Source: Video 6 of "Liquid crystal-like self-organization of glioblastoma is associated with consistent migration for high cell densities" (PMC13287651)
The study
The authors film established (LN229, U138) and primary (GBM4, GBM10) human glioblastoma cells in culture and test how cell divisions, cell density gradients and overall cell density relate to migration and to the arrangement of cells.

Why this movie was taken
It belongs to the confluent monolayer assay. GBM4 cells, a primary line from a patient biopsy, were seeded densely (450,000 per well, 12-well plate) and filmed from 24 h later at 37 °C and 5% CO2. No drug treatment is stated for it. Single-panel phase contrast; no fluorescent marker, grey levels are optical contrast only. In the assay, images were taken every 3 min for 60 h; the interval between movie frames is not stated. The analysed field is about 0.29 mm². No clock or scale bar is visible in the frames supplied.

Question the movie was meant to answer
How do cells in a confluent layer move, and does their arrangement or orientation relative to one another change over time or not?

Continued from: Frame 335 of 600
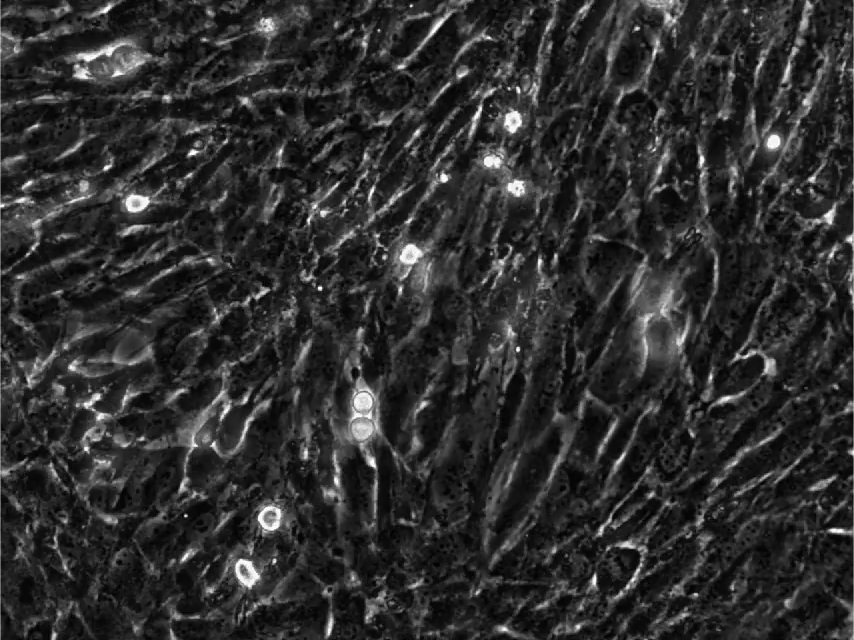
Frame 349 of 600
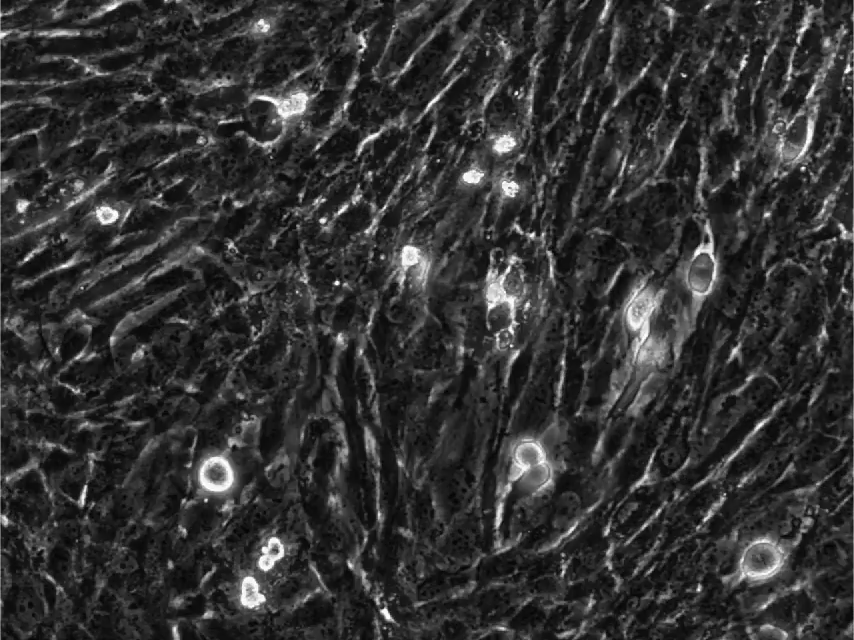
Mitosis keeps its rapid pace, but a prolonged one may leave daughters that do not settle. The delayed cell right of centre had flattened into two daughters by frame 340; then both appear to retract, the upper becoming a granular, refractile spindle by 347. In other cells, a mitosis held too long activates a 53BP1–USP28–p53 timer that arrests or kills the daughters (PMC12815461); whether p53 works in GBM4 cells is not given, and this could still be a transient contraction.

Ordinary divisions nearby respread well. Pairs at the upper right and right are present at 340 and flat by 342. A cell at the lower centre rounds around 342, elongates by 347 and splits steeply by 349, matching its trailing tail. New cells round at the lower left and lower right, the latter with a probable metaphase plate.

The two compact lower left bodies become lobed without respreading, favouring apoptosis. A central cell retracts amid bleb-like vesicles; death and blebbing division both remain possible. Meanwhile traffic sorts by side: cells on the right run up their axis while those at the upper left and upper centre run down theirs. The main domains persist.

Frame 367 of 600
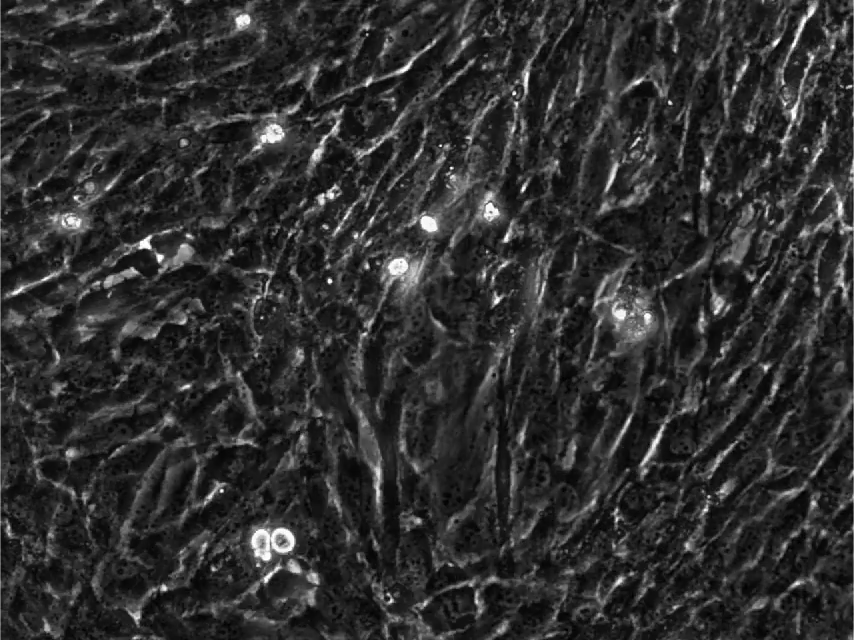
The prolonged mitosis right of centre ends in the loss of its progeny. Both daughters round up by frame 352, draw together by 355 and form a blebbing mass by 358; between 364 and 367 this abruptly loses its refractility, leaving granules and two bright spots. Slow contraction followed by sudden loss of contrast fits apoptosis with late membrane rupture, so the retraction noted at 349 was not transient. The sisters may have stayed linked by a midbody, and damage from mitotic delay is a plausible cause.

Elsewhere division succeeds: the round lower left and lower right cells and the tailed right-hand cell have left mitosis by 352 and flatten by 355. The blebbing central cell flattens amid vesicles by 352 without leaving a compact corpse, which favours survival, though lysis is possible. The two lower left bodies remain compact and side by side, their fate unresolved.

Opposing traffic continues through these gains and losses: upper left and upper centre cells still move down their axis, while cells on the right and below the centre move up. Neighbours occupy the vacated sites, and the steep and oblique domains persist.

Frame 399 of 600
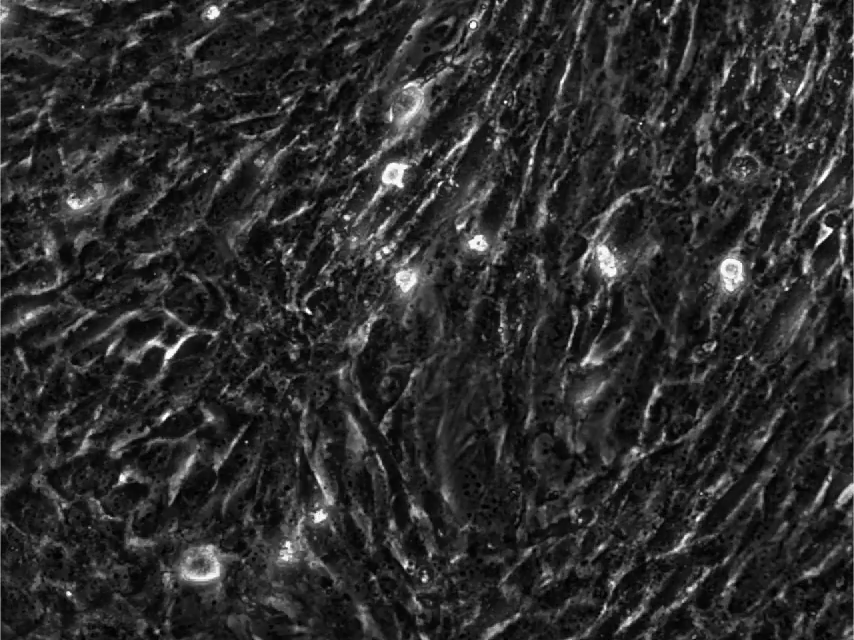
Death outpaces visible division over this stretch, yet the layer stays closed, ordered and moving. The two lower left bodies collapse in turn, the right one by frame 378 and the left by 388, and are granular scraps by 399, which settles them as probable apoptosis. An older compact body at the upper left also fades by 375. At the right, two neighbouring cells retract and vesiculate by 372. The upper fades to a dim, granular ghost by 394 while the lower stays a compact, lobed body, so their deaths, if related, proceed at different rates.

The dying mass right of centre condenses into a refractile clump by 388, so the lysis I inferred at 367 was not its endpoint; contraction or engulfment of the remains could explain this.

An upper-centre spindle cell retracts along its slant by 388 and is compact and angular by 394, its fate open. Large cells newly round at the upper centre and lower left are better mitotic candidates. The upper left now slants at about 30° instead of lying near horizontal, drawing closer to the steep domain, and the central fan persists. Cells at the upper left and upper centre keep moving down their axis while a band right of centre moves up, so the opposing streams outlast the deaths within them.

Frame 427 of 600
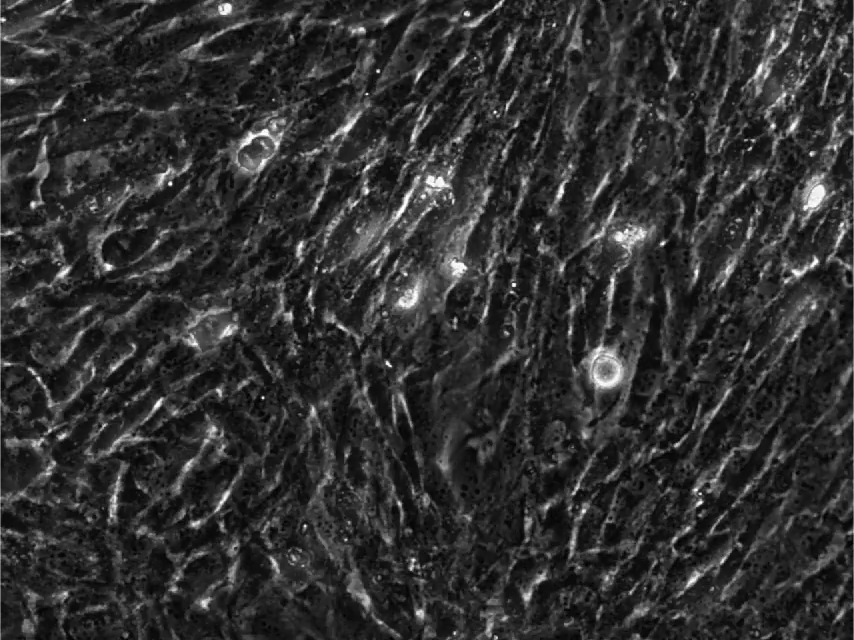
Death and division both run to completion here, and death shows two speeds: a long compact phase, then abrupt breakup. The upper-centre spindle cell left open earlier is probably apoptotic: it stays rounded through frame 413, is lobed and shrunken by 418 and is only debris by 427. The compact body below it fades more gradually. At the right, the lobed body dims by 404 and is lost by 418, through lysis, engulfment or detachment. The clump right of centre lingers, so clearance varies widely.

The large upper-centre and lower left mitotic candidates both split at about 401 and are flat by 408. The upper-centre pair lies along the local slant, and an upper-right cell likewise splits along its steep axis at 413 and respreads by 418, so divisions in the ordered region still fit the surrounding direction.

Below the lingering clump, a broad cell retracts from 413 and is a refractile sphere by 427, probably in mitosis; others round or retract at the left. A small gap near the centre opens by 408 and closes by 413. The steep and oblique domains persist.

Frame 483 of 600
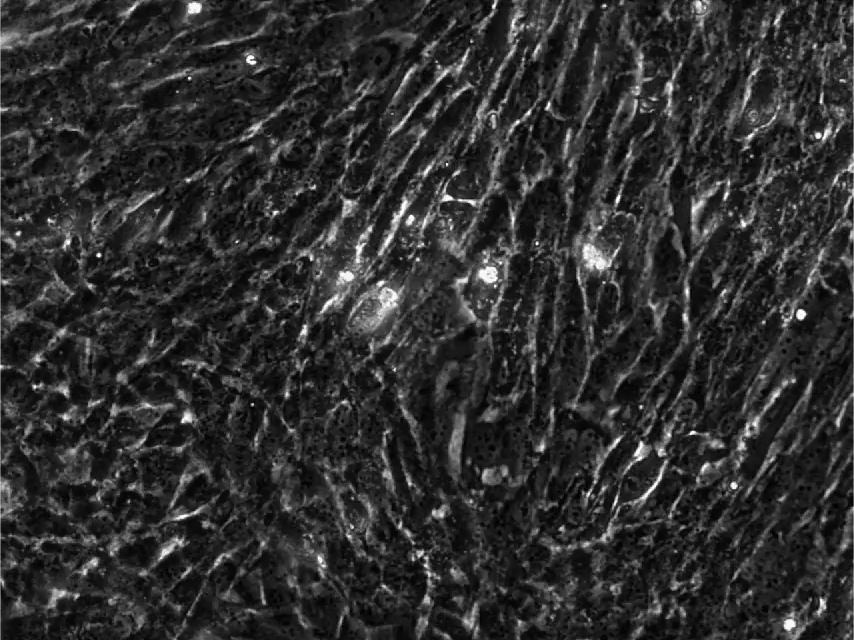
The living cells now seem to carry the remains of the dead ones, which favours engulfment over passive debris. Near the centre, a neighbour rounds by frame 446 with a granular clump at one pole and has respread by 455, leaving the clump in place. By 483 another cell contracts into an oval with a second clump at its upper end, and the lingering clump right of centre lies within or on a broader cell. Adhesion on top cannot be excluded in phase contrast, but slow digestion in phagosomes would explain the slow clearance.

The refractile sphere cleaves at 430 and its daughters are flat by 436, confirming mitosis; a cell just below it splits at 431, and another pair forms at the right by 462. A lower left gap beside a rounded cell opens by 455 and closes by 474, whereas smooth areas below the centre, where domains converge, change shape but persist, probably as exposed substrate or thin lamellae.

Movement is about half as fast as at the start but more strictly along the cell axis. Upper left cells stream down their slant while cells at the lower centre and right stream up, a two-way pattern similar to that near frame 390. The upper-right steep domain holds and the central fan remains, while lower left cells look shorter and more mixed, so order is not equally stable everywhere.

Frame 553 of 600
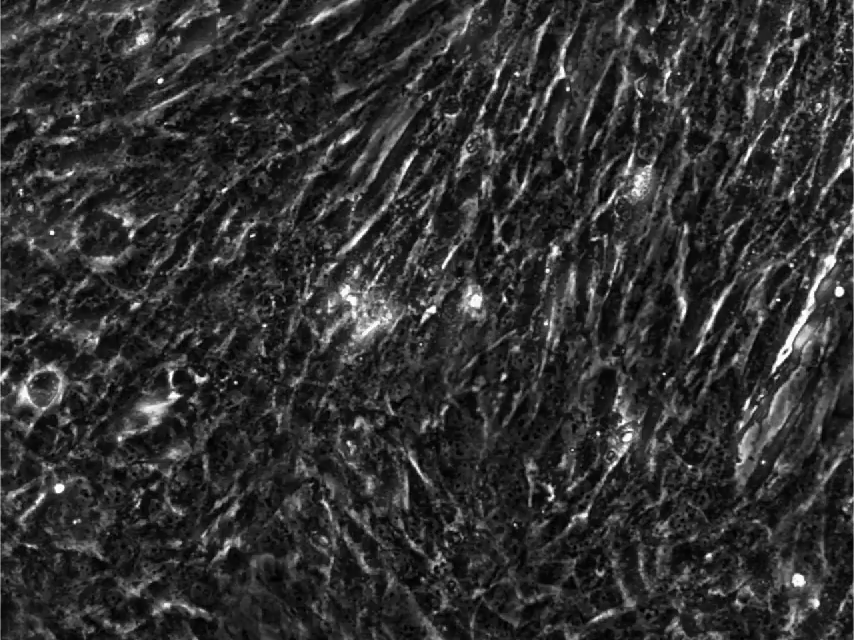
Two-way traffic is now the layer's steady mode: upper left and upper centre cells slide down their axis while cells on the right slide up, in nearly equal shares. In models of elongated glioma cells, crowding likewise favours opposing streams over one shared direction (PMC7244185). The clump right of centre rides the upward side, travelling about 80 pixels up the steep axis by 553, roughly 55 µm if the frame is the analysed field. Its granular halo supports carriage by a living cell.

Another carrier fares worse. The central cell that contracted around its own clump is a refractile, granular body by 496, separates from the clump by 524 and disperses by 540, so it probably died and left the older remains behind. A small cell below and right of centre, round at 506, turns compact, then granular and lobed, also favouring death.

Division continues: by 506 two pairs, right of centre and at the lower right edge, lie along the steep or oblique direction; both have respread by 518, and the gap beside the lower pair has closed. A longer gap opens there by 553, beside a cell drawing up along the slant.

The smooth areas below the centre, persistent until 495, are now mostly filled. The lower right turns steeper and the upper left keeps its slant, so the right side and upper field now share a closer direction.

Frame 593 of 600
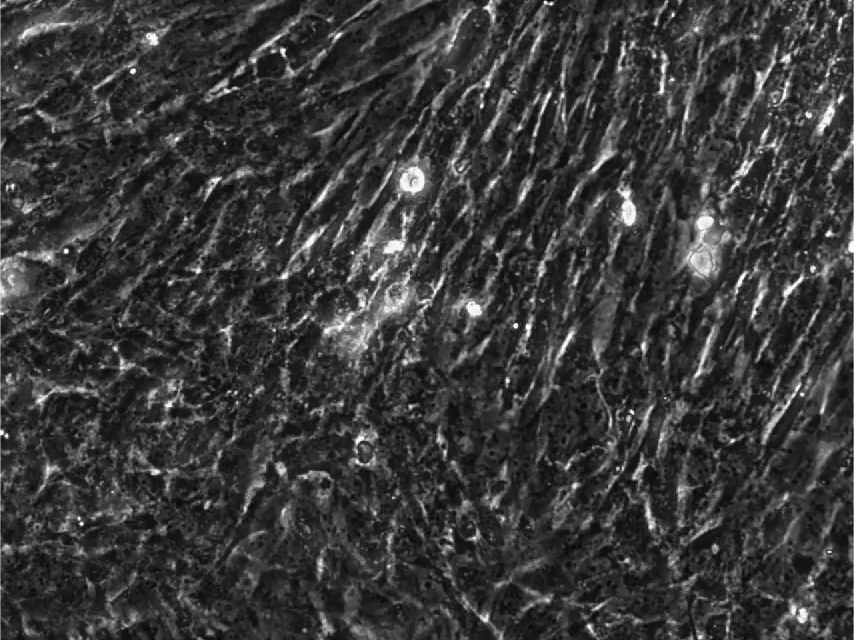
The late layer keeps making and resealing space without losing its domains. Beside the long right-hand gap, the cell that was drawing up along the slant becomes a refractile rounded mass by frames 560–566 and is flat by 573, so retraction, probably for mitosis, best explains the opening. Neighbours and any daughters fill it by 586.

In the upper left, a refractile pair at 580 is flat by 586, fitting late cytokinesis. At the right, a cell rounds by 590, splits at 592 along the steep axis and its daughters bleb at 593, a quick division. Another cell retracts above the centre by 573, is compact and lobed by 580 and still unsplit at 593; mitosis and death both remain possible. The small lobed body below and right of centre fades by 566, strengthening death.

The carried clump stops rising, condenses by 586 and drops back by about a third of its climb, so its carrier may be reversing, contracting or dying. The upper left stream still runs down its axis against upward motion at the lower right. The steep and oblique domains and the central fan persist, though cells in the fan are less aligned, and the lower left stays mixed.

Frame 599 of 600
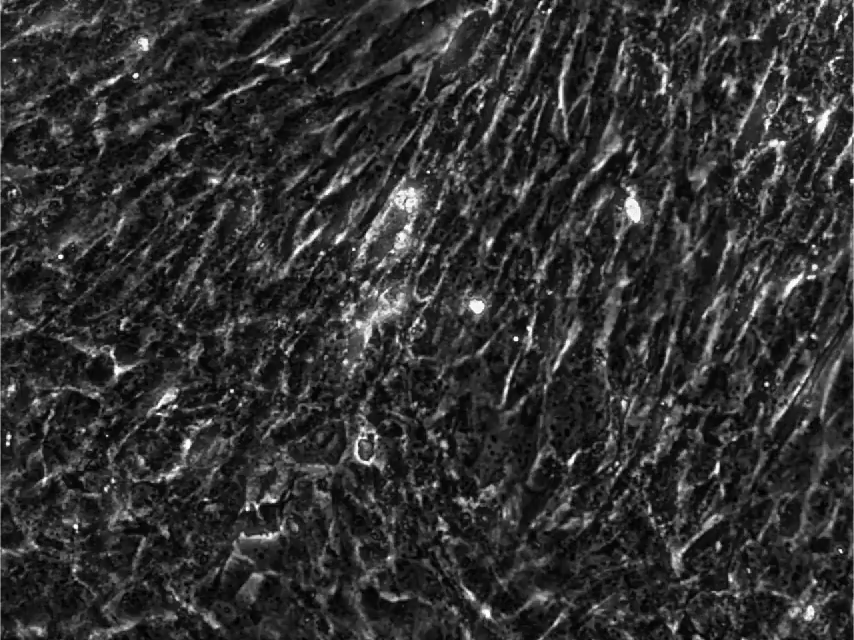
The layer ends the movie still turning over, with its local order and two-way motion intact. The compact, lobed body above the centre, left open at 593, turns granular by 594 and loses its bright rim by 595 without giving daughters, so death is now the better reading. The blebbing daughters at the right flatten within about two frames and leave no compact corpse, so that division succeeded.

Left of and below the centre, a dark, round profile with a bright rim appears by 594. Rounded inclusions like a nucleus are visible in it at first and vanish by 597, a bright septum divides it into two lobes at 598, and by 599 the lobes have flattened. A cell rounding and cleaving flush with its neighbours fits this best; a brief gap bridged by a protrusion is the alternative. Low, dark mitotic cells like this would be easy to mistake for holes in so crowded a layer.

The carried clump barely moves. Across the movie, cells exchanged places, divided and died while directions became more alike: the upper left turned from near horizontal to about 35°, the lower right turned steeper, and the upper right stayed steep. Upper left cells still slide down as lower right cells slide up.

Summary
GBM4 cells form a crowded but fluid layer whose movement becomes organised. Early on, cells shift in short-lived patches with weak overall alignment. By about 191 neighbouring cells match direction better: horizontal at the upper left, steep at the upper right and oblique at the lower right. From about 336 opposing streams settle in, with upper left and upper centre cells sliding down their axis while right-hand and lower central cells slide up. Movement slows to about half its starting rate but becomes more strictly axial. Turnover continues throughout. Cells round, cleave and respread, usually near the local axis and most often around 271–360; rounding briefly exposes substrate, which daughters and neighbours refill (287–315). Other cells compact, bleb and fragment, probably by apoptosis, most visibly at 367–427. If the movie spans 60 h, frames are about 6 min apart.

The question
Cells keep moving at confluence, and their arrangement changes toward greater order. A whole-field alignment index rises from about 0.2 at the start, dipping to 0.14 near frame 61, to about 0.3 by 211 and then holds. Regions converge: the upper left turns from near horizontal at 151 to about 35°, the lower right from about 45° to 60–65°, and the upper right stays near 68°. The lower left and central fan lose order late. Net movement is small because roughly equal areas move each way along the axis: anti-parallel streams. Motion along the axis exceeds that across it about 1.3–1.6-fold early and twofold late, and the late pattern partly persists for 200 frames. In the study's other confluent layers, U138 is also aligned (index up to 0.47), whereas GBM10 and LN229 stay near zero, so crowding alone is not enough. Cell elongation probably matters: in a glioma model, stretched, dense cells form opposing streams (PMC7244185). One field cannot show how general this is.

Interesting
1. Slow mitosis with lost daughters. A cell round from 302 divided at about 328 and both daughters died by 367; another, round from 153, cleaved at 184 and one daughter died by about 242; a third divided at 309 and two cells, probably its daughters, contracted together at 326–330 and died by 388. Many quicker divisions respread. A mitotic timer or spindle error could explain this. Confidence: moderate for the first two sequences, low for the third and for the cause. Test: film histone, p53 and caspase reporters, relating mitotic duration to daughter fate.

2. Living cells may carry corpses. Clumps stayed with cells that rounded and respread (446–455), one rode the upward stream between 483 and 553, and another carrier itself apparently died (496–540). This could be engulfment with slow digestion. Confidence: low to moderate, as surface adhesion looks similar. Test: pH-sensitive corpse labels, confocal imaging and blocking phosphatidylserine recognition.

3. Death near the central fan. Several cells died near where directions meet (172–281, 427, 536). In other glioma cultures, caspase-3 signal rose about 30% at −1/2 orientation defects and fell at +1/2 heads (PMC12247727, preprint). Confidence: low, since deaths also occur elsewhere. Test: map defect type and caspase events across many fields against randomised positions.

